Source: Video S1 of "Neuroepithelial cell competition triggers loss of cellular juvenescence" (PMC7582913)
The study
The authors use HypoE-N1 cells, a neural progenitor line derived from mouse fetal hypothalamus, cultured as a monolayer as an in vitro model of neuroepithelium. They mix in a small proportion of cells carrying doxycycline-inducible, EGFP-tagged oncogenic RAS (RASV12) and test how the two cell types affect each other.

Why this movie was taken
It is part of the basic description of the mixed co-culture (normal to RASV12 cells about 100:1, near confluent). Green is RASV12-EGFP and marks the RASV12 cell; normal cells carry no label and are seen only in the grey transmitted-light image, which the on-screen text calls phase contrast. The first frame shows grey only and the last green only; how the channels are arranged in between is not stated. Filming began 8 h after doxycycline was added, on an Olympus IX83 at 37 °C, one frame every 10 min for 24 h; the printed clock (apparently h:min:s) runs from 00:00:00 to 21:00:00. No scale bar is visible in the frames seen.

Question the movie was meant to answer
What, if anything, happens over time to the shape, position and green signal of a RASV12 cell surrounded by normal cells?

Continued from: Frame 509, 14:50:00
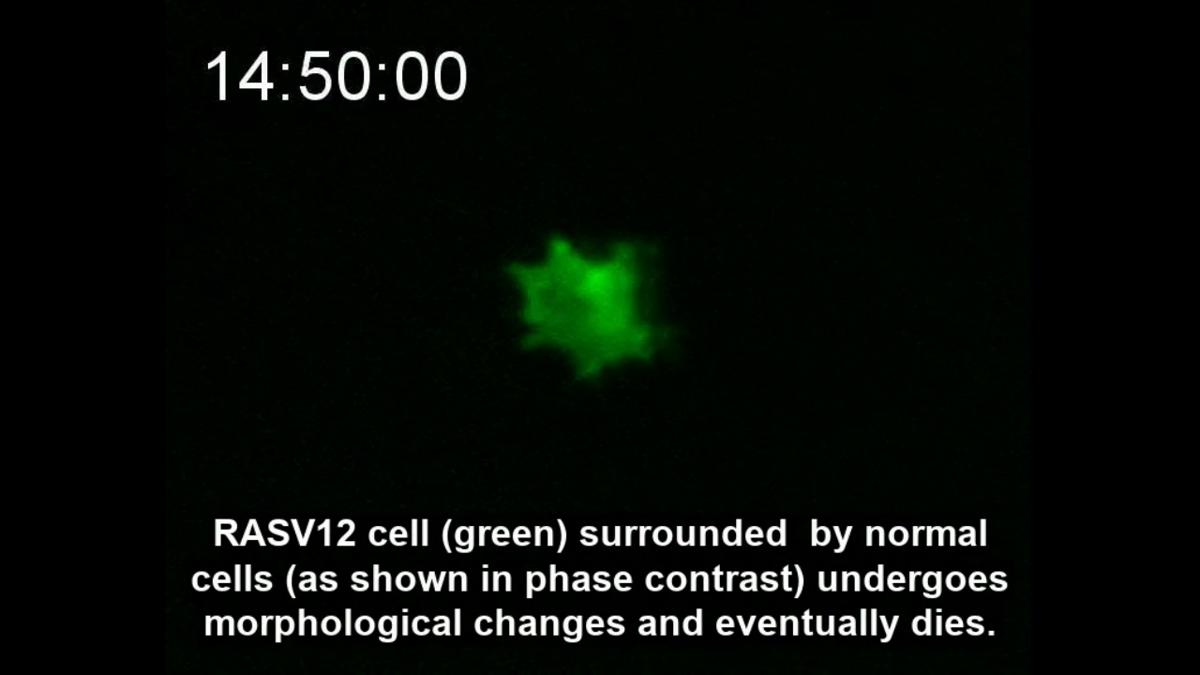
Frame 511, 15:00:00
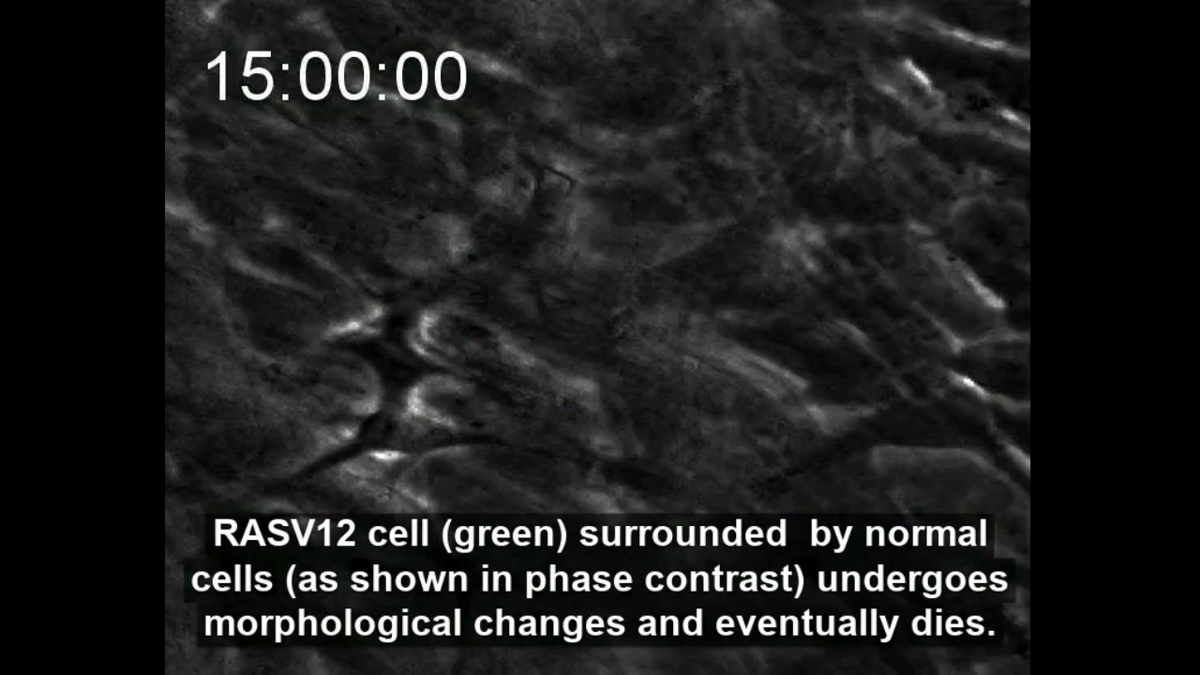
The normal progenitors still surround the RASV12 cell as a crowded sheet of elongated, overlapping cells, with no large clearing or debris to suggest that the mutant has been expelled. The missing EGFP-RASV12 again reflects the return to transmitted light, not protein loss or death.

If the channels line up, the spiky cell seen 10 minutes ago falls on dim, granular sheet, with no bright, refractile ball. That makes complete rounding and detachment less likely, although a flat neighbour could hide the mutant or its borders. The bright granular patch that lay inside its upper edge at 10:30 is no longer distinct, and this view may be held from a nearby time.

Beside the mutant, rounded, bright-rimmed ends of several cells face a dark, branched structure. Their convex edges fit blunt cell ends bordering a cleft, so the gap reading regains some weight against a slender cell with a phase halo. The cleft lies within about a cell's width of the mutant without touching it. It was present from the start, so nothing here shows it to be a response to RASV12.

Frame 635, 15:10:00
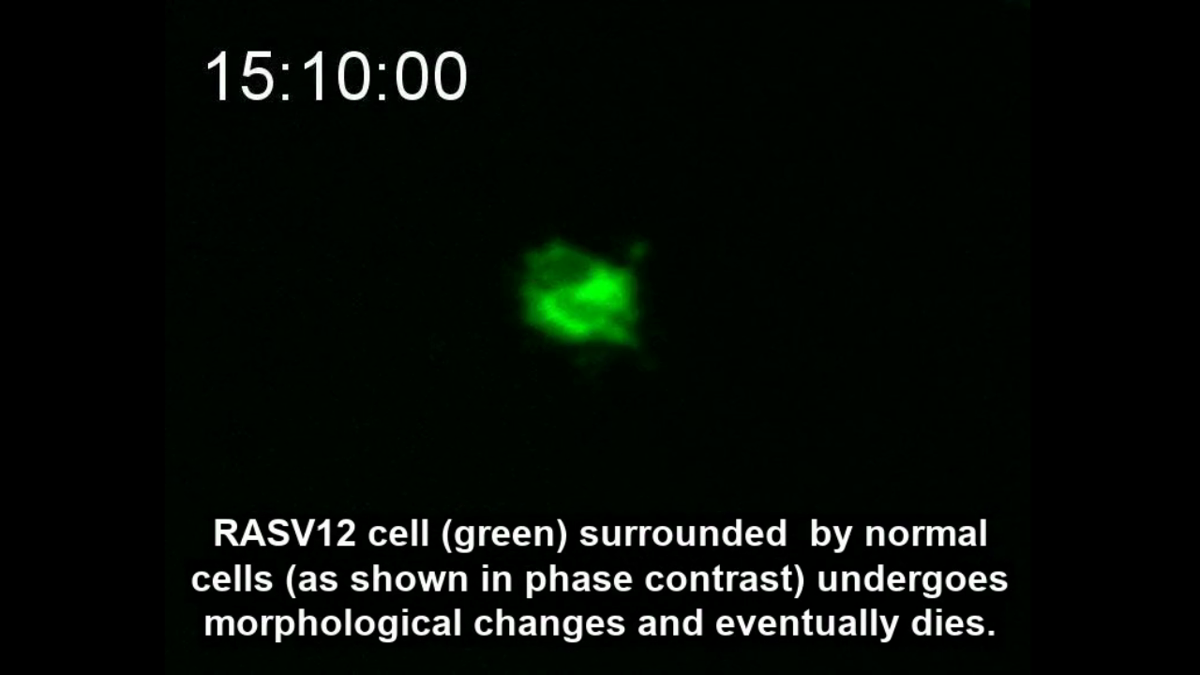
The RASV12 cell has contracted sharply since its last EGFP view: in about 20 minutes it loses roughly a quarter of its footprint and most of its spikes, after four hours at a nearly constant size. The dense EGFP-RASV12 that lay along one flank at 14:50 becomes a much brighter patch on that side and a curved band along the lower edge, while the total signal does not rise. The same protein is therefore packed into a smaller, probably thicker and more folded cell; new synthesis is not needed.

This is the first abrupt, whole-cell change of the movie. A surge of actomyosin contraction with loss of adhesions would produce it. Dying cells contract in this way when caspases activate the kinase ROCK1 [PMC8087448], and MDCK RASV12 cells also become contractile when normal cells touch them [PMC6548300], so a passing contraction and the start of death both fit.

A dimmer oval area lies near the upper edge. It could be the nucleus, from which membrane-anchored RAS is largely excluded, a large macropinocytic vacuole, or simply a thinner region. A pointed lower corner and a faint extension below suggest some adhesions persist. A small knob off the upper corner is probably the tip of a thin projection, though a shed fragment is possible.

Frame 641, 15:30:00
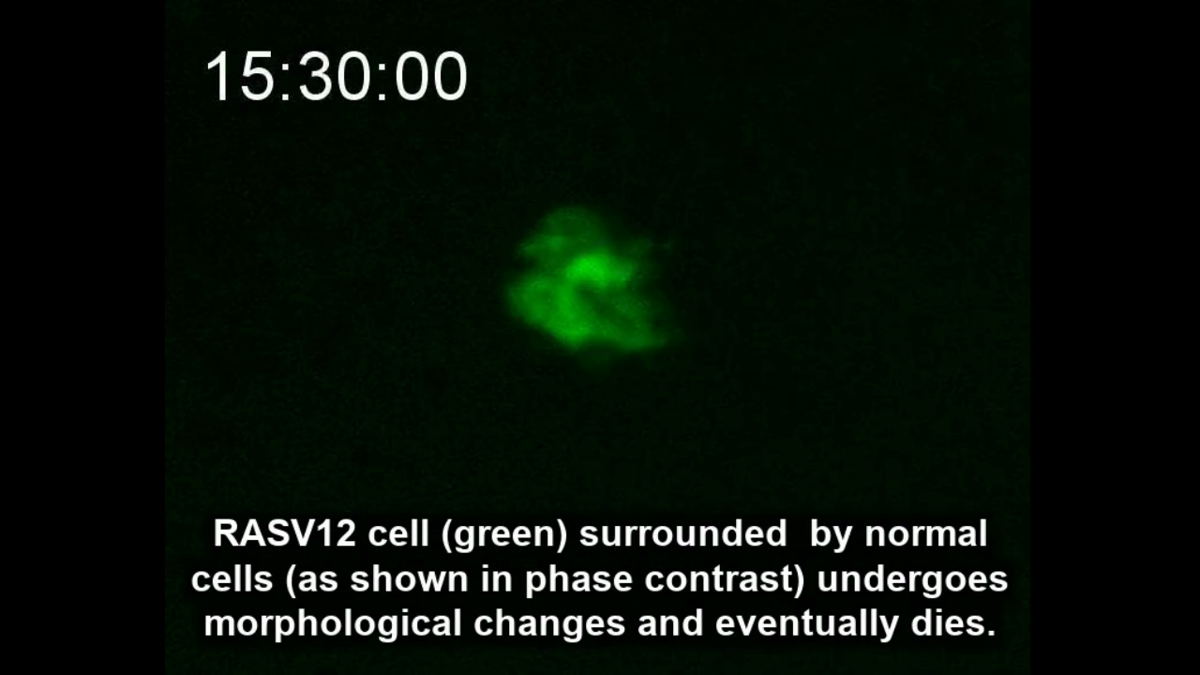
The RASV12 cell swells outward again straight after its contraction, covering roughly half as much ground again by 15:30. A smooth, domed lobe rises from the upper edge, a notch separates it from a second lobe on the flank, and the opposite lower corner tapers outward. Two readings compete. Large blebs, pushed out by pressure as the cortex contracts, would make smooth domes and would follow a sharp contraction naturally; broad ruffles or lamellipodia driven by active RAS would mean the cell is re-spreading. One view cannot separate them, so recovery should not be assumed.

The bright central EGFP-RASV12 patch persists as a hook around a dark, elongated cleft, while the lower band becomes more diffuse. This fits folds opening out over a groove or vacuole. The earlier dim oval is no longer distinct, which weakens, but does not exclude, the nucleus reading.

The cell is unchanged from 15:10 to 15:20, probably a held image, so the speed is uncertain. The total EGFP-RASV12 is about the same as before, so the dimmer body fits spreading without protein loss or leakage, although the raised background also makes thin margins easier to see. The body remains continuous, without clear fragmentation.

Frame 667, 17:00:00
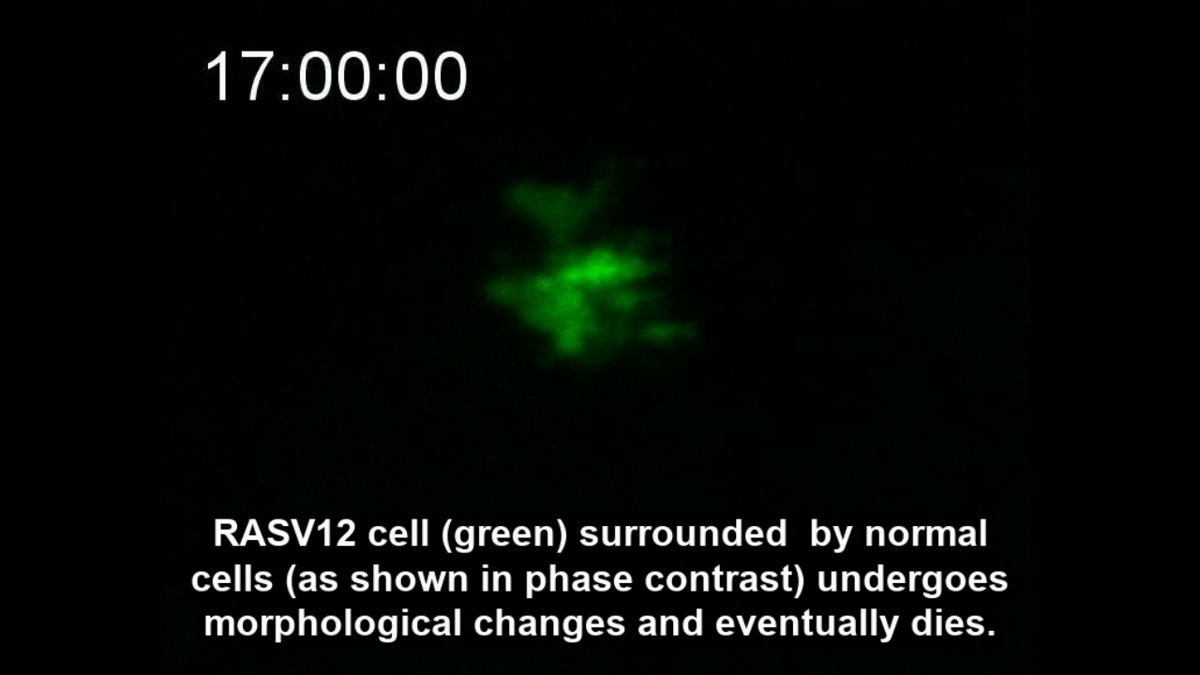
The RASV12 cell opens out into an irregular, branched shape, mostly between 15:40 and 16:10, and nearly doubles the footprint it had when contracted. The smooth upper dome moves away from the body on a narrowing neck by 15:50, becomes a dim, flat-topped fan, then by 17:00 a notched sheet with two pointed arms. The rounded, necked dome at 15:50 looks like a large bleb. The later pointed sheet does not, because a free bleb stays round or is drawn back, so its membrane has probably been caught and stretched, by adhesions of its own or by neighbours moving past. The flank lobe also sharpens to a point.

The body is becoming less even. The hooked EGFP-RASV12 patch straightens into a dense bar, compact spots appear by 16:10 and then soften, and dark clefts separate it from the lower corner, now almost an island. Folds and vesicles within a stretched cell would explain this. Early fragmentation is a real alternative, as is unseen neighbours wedging in. The total signal ends close to where it began, so little membrane-bound protein has been lost. The darker background could hide thin bridges, and the pieces do not scatter, so death is not yet shown.

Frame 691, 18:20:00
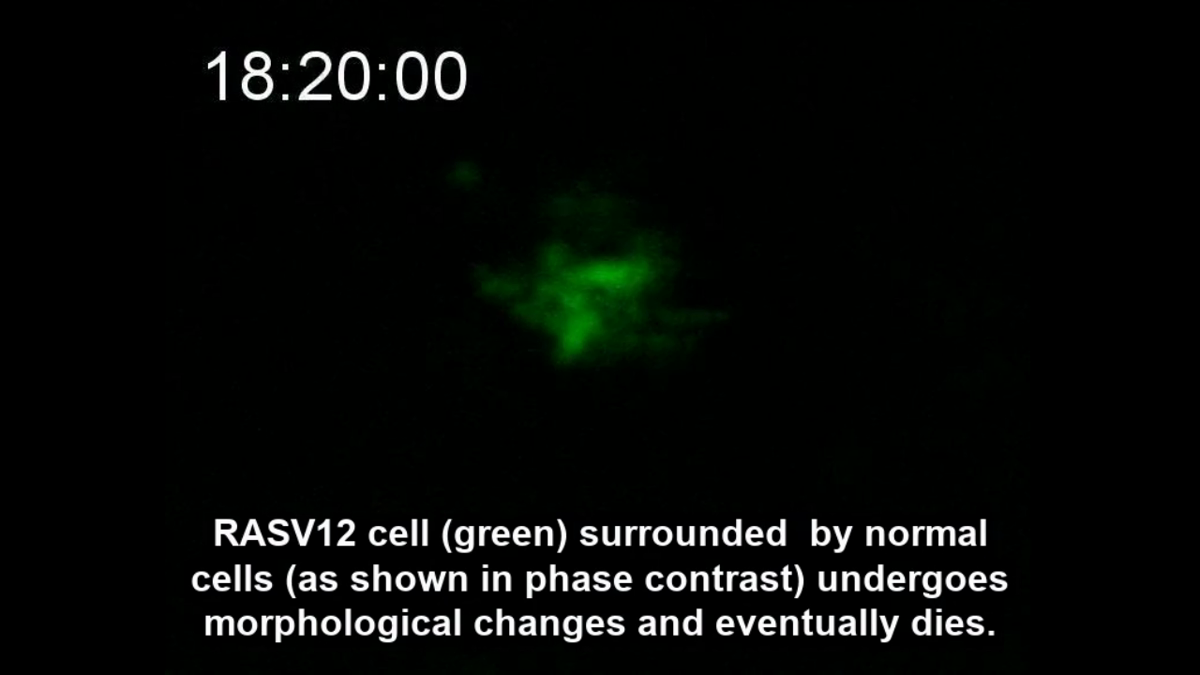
The RASV12 cell appears to pinch off part of itself, the strongest hint so far of fragmentation, while its main body stays in place. After 17:10 the neck of the upper sheet thins out of view. By 17:20 one of the sheet's arms has become a smooth oval separate from the body, and the other is left as a faint, beaded strand. Membrane freed from adhesions would round up as the oval does, so the sheet was no longer held taut on that side. Cortical contraction or neighbours wedging in could sever the neck, though a thin tether may remain.

The oval nearly vanishes between 17:40 and 17:50, leaving a small spot at its outer side. The whole view dims then, but the oval's signal falls about twentyfold and the body's by less than half. The body partly recovers by 18:20 and the oval does not return. Rupture, uptake by an unlabelled neighbour, retraction or loss of focus could explain this.

The body keeps its EGFP-RASV12 bar and lower corner, and the near-island extends into thin streaks instead of separating. Partial shedding fits better than completed death.

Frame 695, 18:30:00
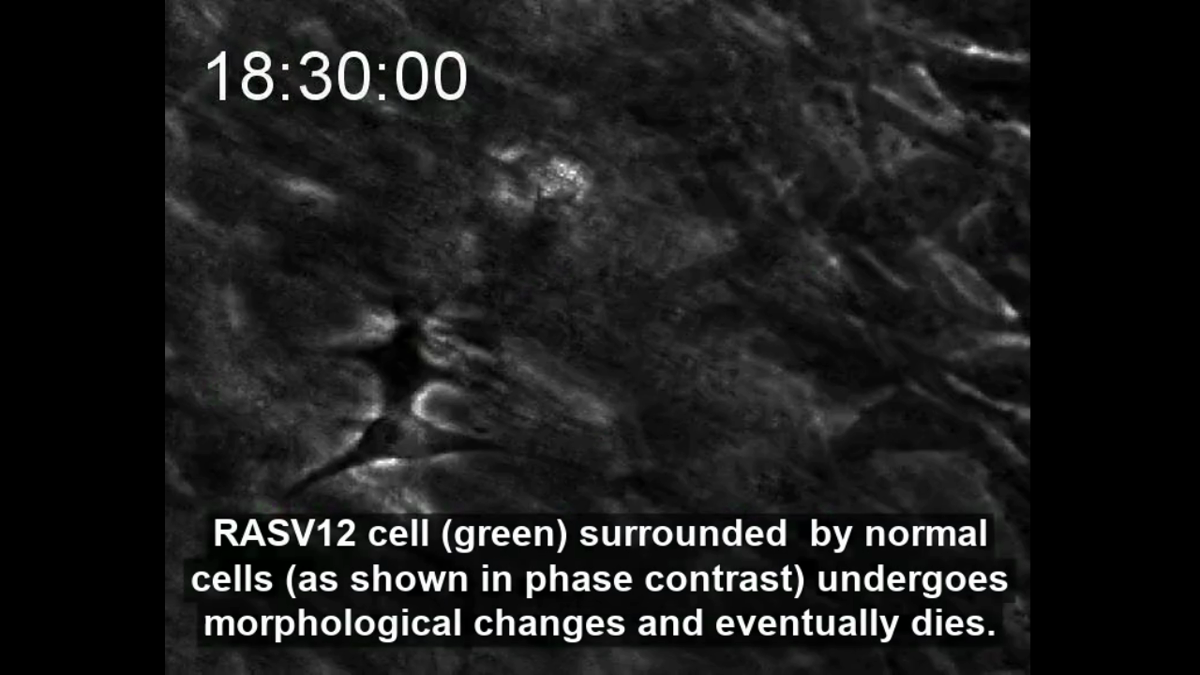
The normal progenitors still form a crowded, overlapping sheet where the RASV12 cell appeared to pinch off membrane, so its partial shedding has left no obvious hole in the layer. EGFP-RASV12 is absent only because the view has returned to transmitted light.

If the channels line up, the mutant's ragged body falls on dim, granular sheet without a bright, refractile ball. That argues against complete rounding and detachment, but a flattened mutant, or one covered by thin neighbours, would be hard to see here. A cluster of bright granules now lies above the body, at the place occupied by the mutant's upper sheet at 17:00 and its detached oval at 17:20 to 17:40. It was not there at 15:00. The granules could therefore be debris of the shed membrane, free or inside a neighbour that took it up. Bright granules also appeared nearby at 10:30, before any shedding, so vesicles of an ordinary neighbour remain possible.

The dark, branched cleft remains open between blunt, bright-edged cells, so they have not closed it. Whether the mutant is dying cannot be judged from this view.

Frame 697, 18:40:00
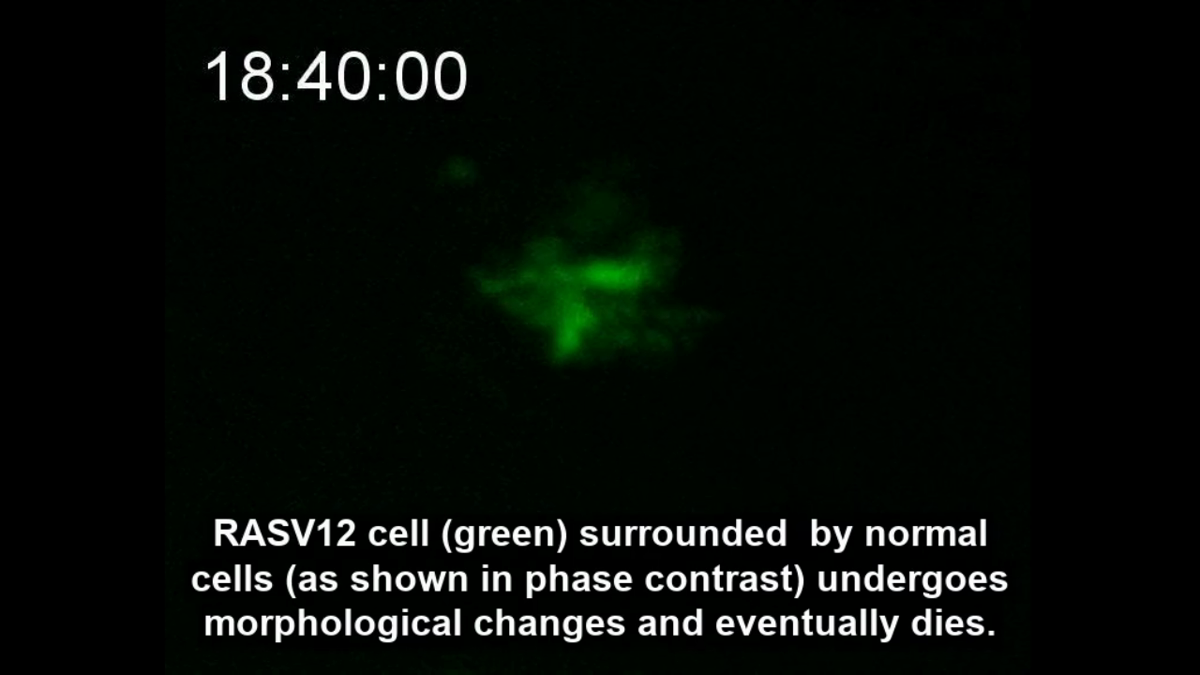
The RASV12 cell remains in place after its partial shedding, ragged but still largely joined up, so complete fragmentation has not followed. Dim EGFP-RASV12 links the dense bar to the bright lower corner I had called almost an island, which favours folds within one stretched body over separate pieces. A pointed arm on one side and faint streaks on the other suggest some adhesions still hold, although neighbours wedging in could also shape them.

The small detached spot persists, and a faint haze lies above the body. The haze could be a thin or out-of-focus remnant of membrane, so uptake by a neighbour is not needed to explain the oval's fading.

Retained signal does not prove viability: lipid-anchored RAS can stay on membranes even after a cell becomes leaky. The ragged outline fits a failing cell or continued remodelling, and death is still not shown.

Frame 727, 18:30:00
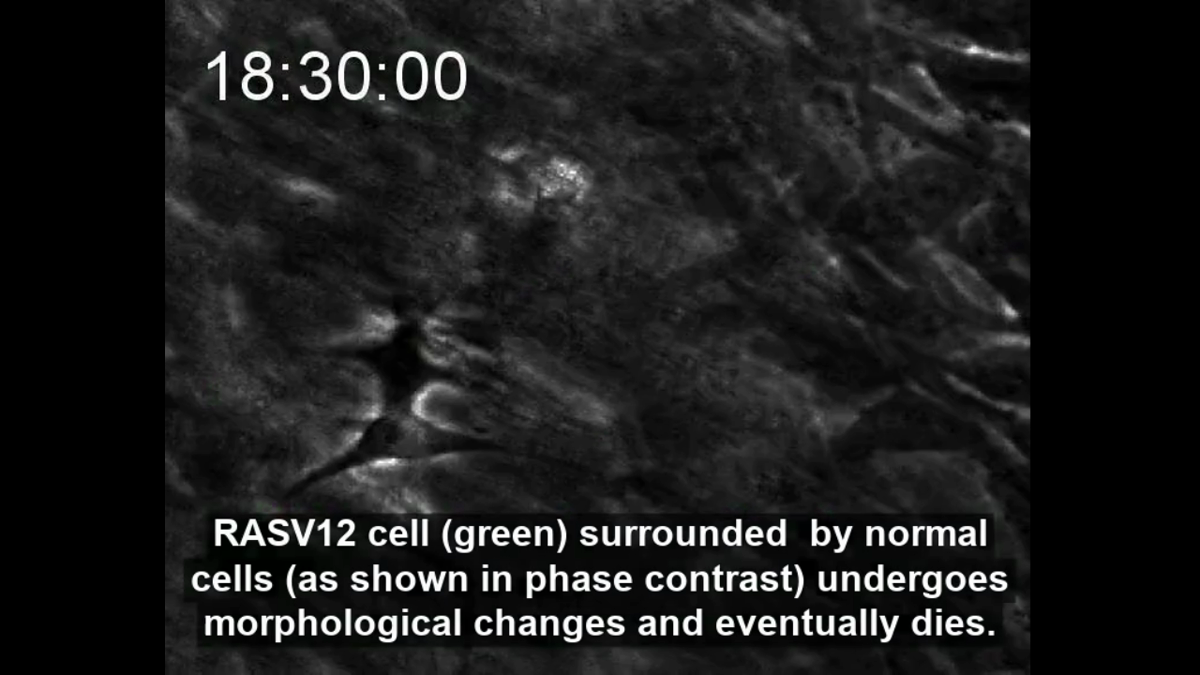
The clock steps back here from 18:40 to 18:30, so the cells have not moved on: this is the earlier moment again in transmitted light. The missing EGFP-RASV12 is neither loss of the protein nor death, and the mutant's ragged shape at 18:40 remains the latest evidence.

Set beside that shape, and if the channels line up, the normal progenitors show no bright, rounded body or ring of contracted cells where the mutant lies. This still argues against complete detachment, but cannot show whether the cell is viable or covered by neighbours.

The cleft's upper end lies about half a cell's width from the mutant's pointed arm. Local tension could therefore connect them, although the cleft's early presence argues against the mutant's late fragmentation having opened it.

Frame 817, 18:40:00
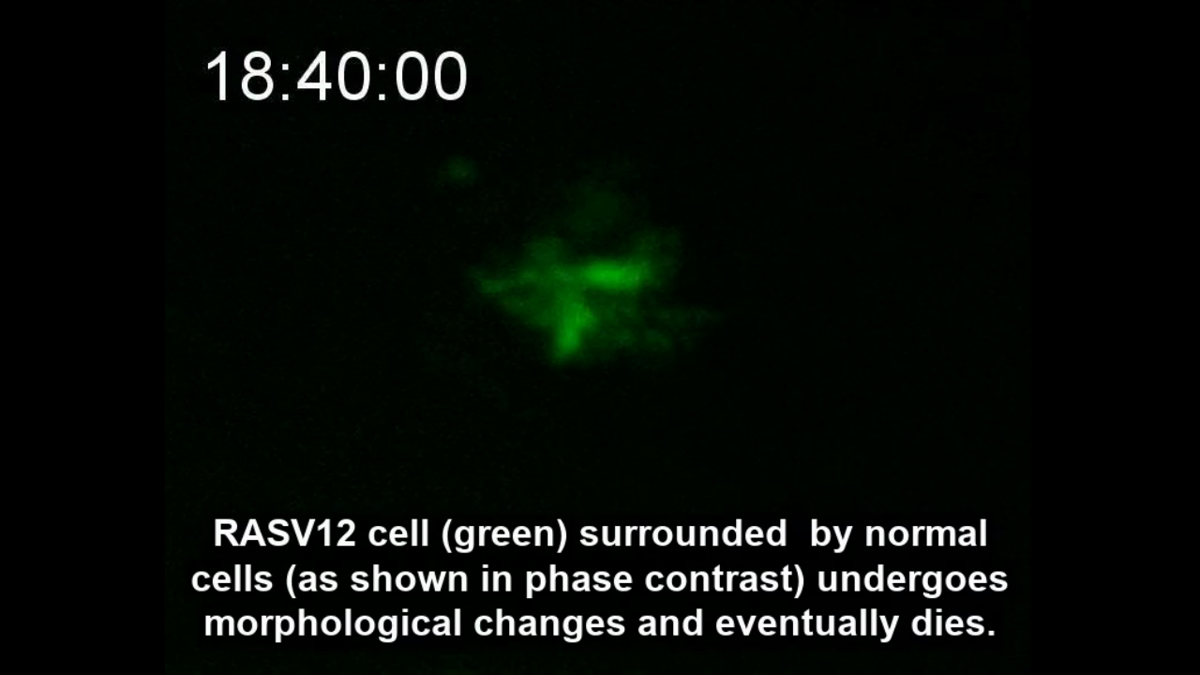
The RASV12 cell is seen again at the 18:40 moment already described, so the clock's return from 18:30 adds no new step toward death. EGFP-RASV12 still joins the dense bar to the lower corner through dimmer membrane, with the pointed arm and faint streaks as before. The signal's reappearance is only the switch back from transmitted light.

Comparing the two views, if they line up, tests what became of the shed membrane. The bright granule cluster sits where the detached oval and its parent sheet lay an hour earlier, yet almost no EGFP-RASV12 remains over it: the surviving spot lies to one side and the faint haze at its lower border. The granules may thus be collapsed remains that have lost their signal, through rupture and dispersal or through quenching in a neighbour's acidic vesicles. An unrelated neighbour lying there is the alternative, and only a label on the normal cells could decide. The pointed arm reaches toward the upper end of the cleft without visibly entering it, so a mechanical link between them remains a guess.

